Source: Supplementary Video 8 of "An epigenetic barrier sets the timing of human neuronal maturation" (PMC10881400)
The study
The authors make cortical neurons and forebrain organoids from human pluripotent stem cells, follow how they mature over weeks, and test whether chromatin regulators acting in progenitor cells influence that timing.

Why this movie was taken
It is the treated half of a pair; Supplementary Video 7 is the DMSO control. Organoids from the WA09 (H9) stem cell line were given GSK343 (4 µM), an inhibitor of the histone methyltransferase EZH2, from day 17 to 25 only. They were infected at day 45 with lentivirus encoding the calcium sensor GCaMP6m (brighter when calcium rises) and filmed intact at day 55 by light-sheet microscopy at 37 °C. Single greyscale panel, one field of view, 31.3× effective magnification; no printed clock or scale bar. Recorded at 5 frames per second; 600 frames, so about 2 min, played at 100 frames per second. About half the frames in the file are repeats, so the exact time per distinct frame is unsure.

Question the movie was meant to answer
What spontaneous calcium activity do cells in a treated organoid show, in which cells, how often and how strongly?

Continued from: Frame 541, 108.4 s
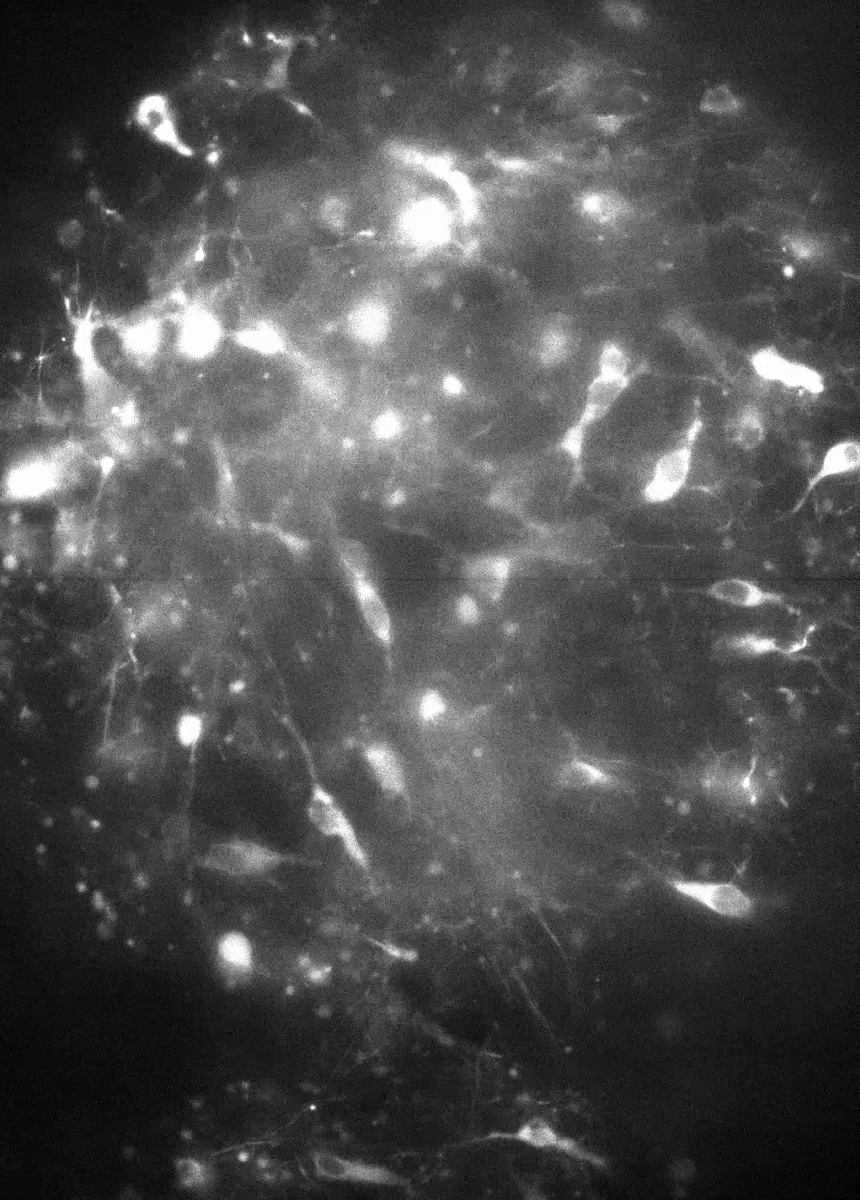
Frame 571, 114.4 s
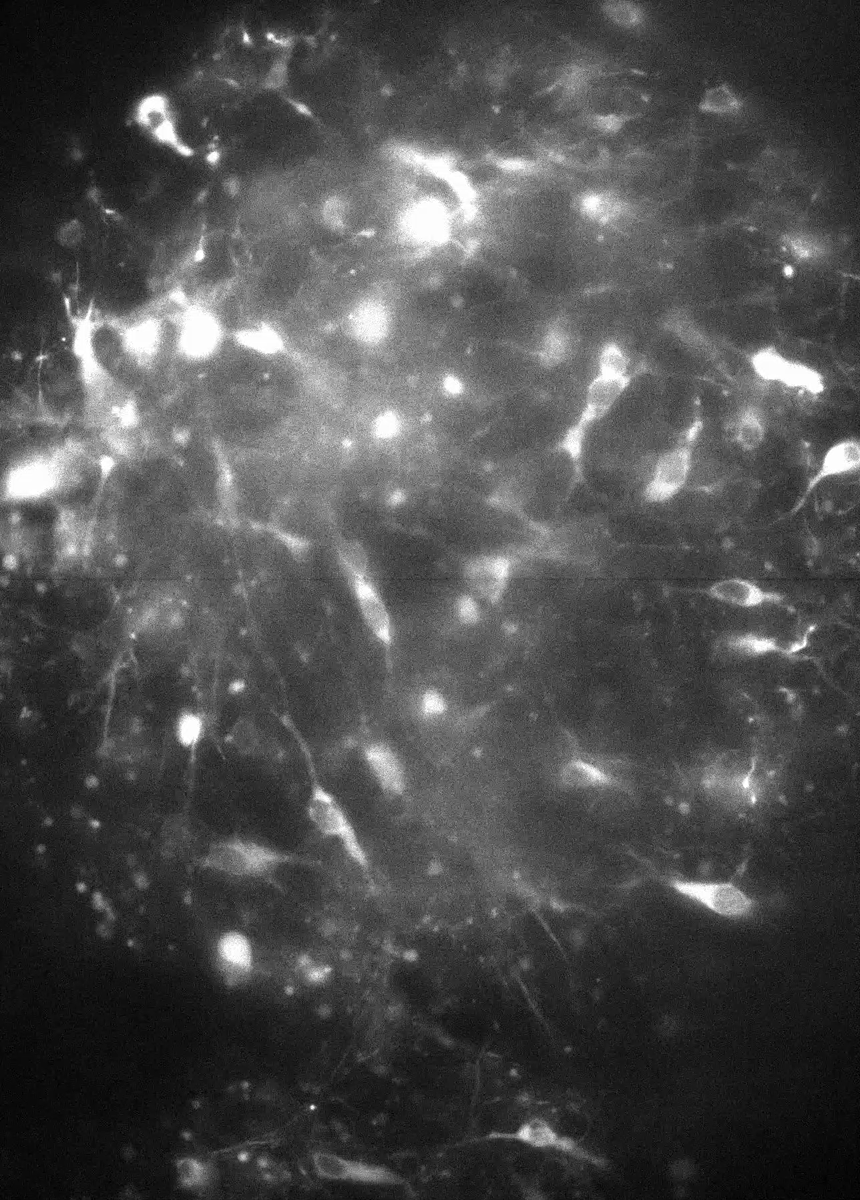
The long thin neurite fires once more while the strongly active neuron by the left cluster finishes clearing calcium, reaching near-rest by about 111–112 s, some 12 s after it fired. The neurite's GCaMP6m signal is low from 109.4 to 111.4 s, rises along nearly its whole length at about 112 s, stays up at 113.4 s and is fading at 114.4 s. Its last three events therefore fall about 7 s apart, perhaps a spell of more regular spiking in the parent cell, though three events are too few to call a rhythm. Its partner at the organoid's top rises in the same step, as in every event so far. The bipolar soma shows no matching burst and the branched left cell stays steady, which keeps a third neuron the likelier parent.

The pear-shaped neuron on the right takes about 3 s to lose half the signal from its event near 108 s, then shows its nucleus, a slow recovery suggesting prolonged spiking or a large calcium load. The neuron at the lower right fires at about 110.8 s, and a short process near it at about 113 s. The spindle neuron fires near 110.8 and 114.2 s. The short process below the bipolar neuron and the left-margin neurite fade. Most somata hold steady, with no network-wide burst.

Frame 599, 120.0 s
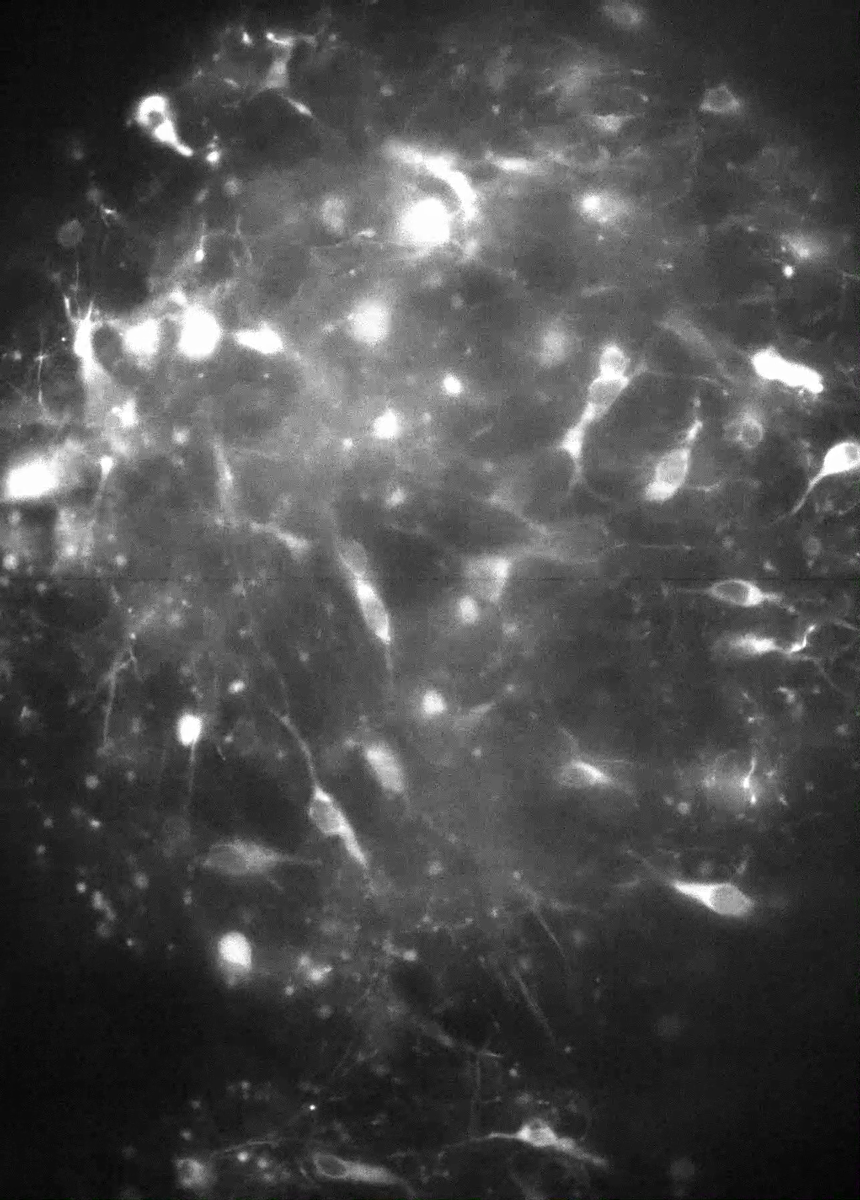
The long thin neurite fires again as the recording ends, extending its run of repeated events. Its GCaMP6m signal is low at 115.4–116.2 s, rises from about 116.6 s along the stretch above the lower bipolar neuron, is strongest near 118 s and is fading by 120.0 s. Its last four events are about 7, 6.6 and 4.6 s apart, so the parent cell fires repeatedly but not with a fixed period. The fine neurite at the organoid's top rises with it yet again, making eleven joint events out of eleven since 46 s; one neuron with widely spread branches, or two cells tightly driven together, would explain this. The bipolar neuron and the branched left cell do not join.

The pear-shaped neuron on the right fires near 116.2 s and a small neuron near the organoid's upper left edge near 118.2 s, probably separate events. Most other somata stay steady. Over about 2 min this organoid showed sparse, mostly cell-by-cell activity, with a few repeatedly co-active groups and no network-wide burst. Whether early EZH2 inhibition increased it can be judged only against DMSO organoids.

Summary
Infected cells in this day-55 organoid, many with the shape of young neurons, carry GCaMP6m, which brightens when calcium rises. Spikes probably open voltage-gated channels, and pumps then clear the calcium; signal halves in about 2–2.6 s in somata and 1–1.8 s in thin branches. The lower bipolar neuron fired near 1, 11, 39 and 53 s, then only weakly near 98.5 s. The upper left edge neuron began the film recovering and fired near 10, 19.5, 31, 43, 60.5 and 85 s. The branched left cell rose with its neighbouring fibres near 3, 9.6, 57.5, 62, 71 and 86 s. The lower-left spindle neuron was the busiest, firing about every 3 s for most of the film. A long thin neurite fired eleven times from 46 s to the end, and a nearly invisible neuron fired strongly near 100 s. Most labelled somata stayed steady and no network-wide burst appeared. Times are approximate because the file repeats frames. GSK343 had been removed 30 days earlier, so any effect on this activity would have to persist in the progenitors' descendants.

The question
The movie answers this partly. Scattered, neuron-shaped cells and fine neurites fire spontaneous transients without a common rhythm: about 14 of some 45 labelled bodies show clear events, while about ten are too saturated to judge. Active cells repeat at intervals from about 3 s to more than 40 s. The clearest evidence is the frame at 11.2 s, where the bipolar neuron and branched left cell are bright, compared with their resting state at 0.0, 96.3 and 120.0 s; at 51.4 s the left-margin neurite and central triangular neuron are brighter. Strength is only relative, because expression differs and bright cells saturate. Cell identity is inferred from shape. The paired DMSO film shows fewer active sites that repeat less often, but its organoid is also dimmer and less saturated, which hides small events. One organoid of each kind cannot establish an EZH2 effect.

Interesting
The branched left cell and the fibres beside the small round soma rose together six times and never apart. This could reflect one cell owning all the processes, shared synaptic input or gap junctions. I am confident that they are linked, but not how. Faster volumetric imaging, sparse two-colour labelling, and synaptic or gap-junction blockers could separate these.

The long thin neurite fired 4–13 s apart, each time with a fine neurite at the organoid's far top, eleven times out of eleven. It was silent before 46 s. The link is clear; whether they are one neuron or two driven together is not. The bipolar neuron joined only twice, so it is probably not the parent, although its own branch runs beside the neurite. Tracing with a membrane label, then patching the parent with synaptic blockers present, would test this.

The neuron firing near 100 s was almost invisible beforehand, so quiet labelled cells may be missed and the active fraction overestimated. I am fairly confident about its dim rest, less so how common such cells are. A calcium-independent red marker expressed with GCaMP6m would count them.

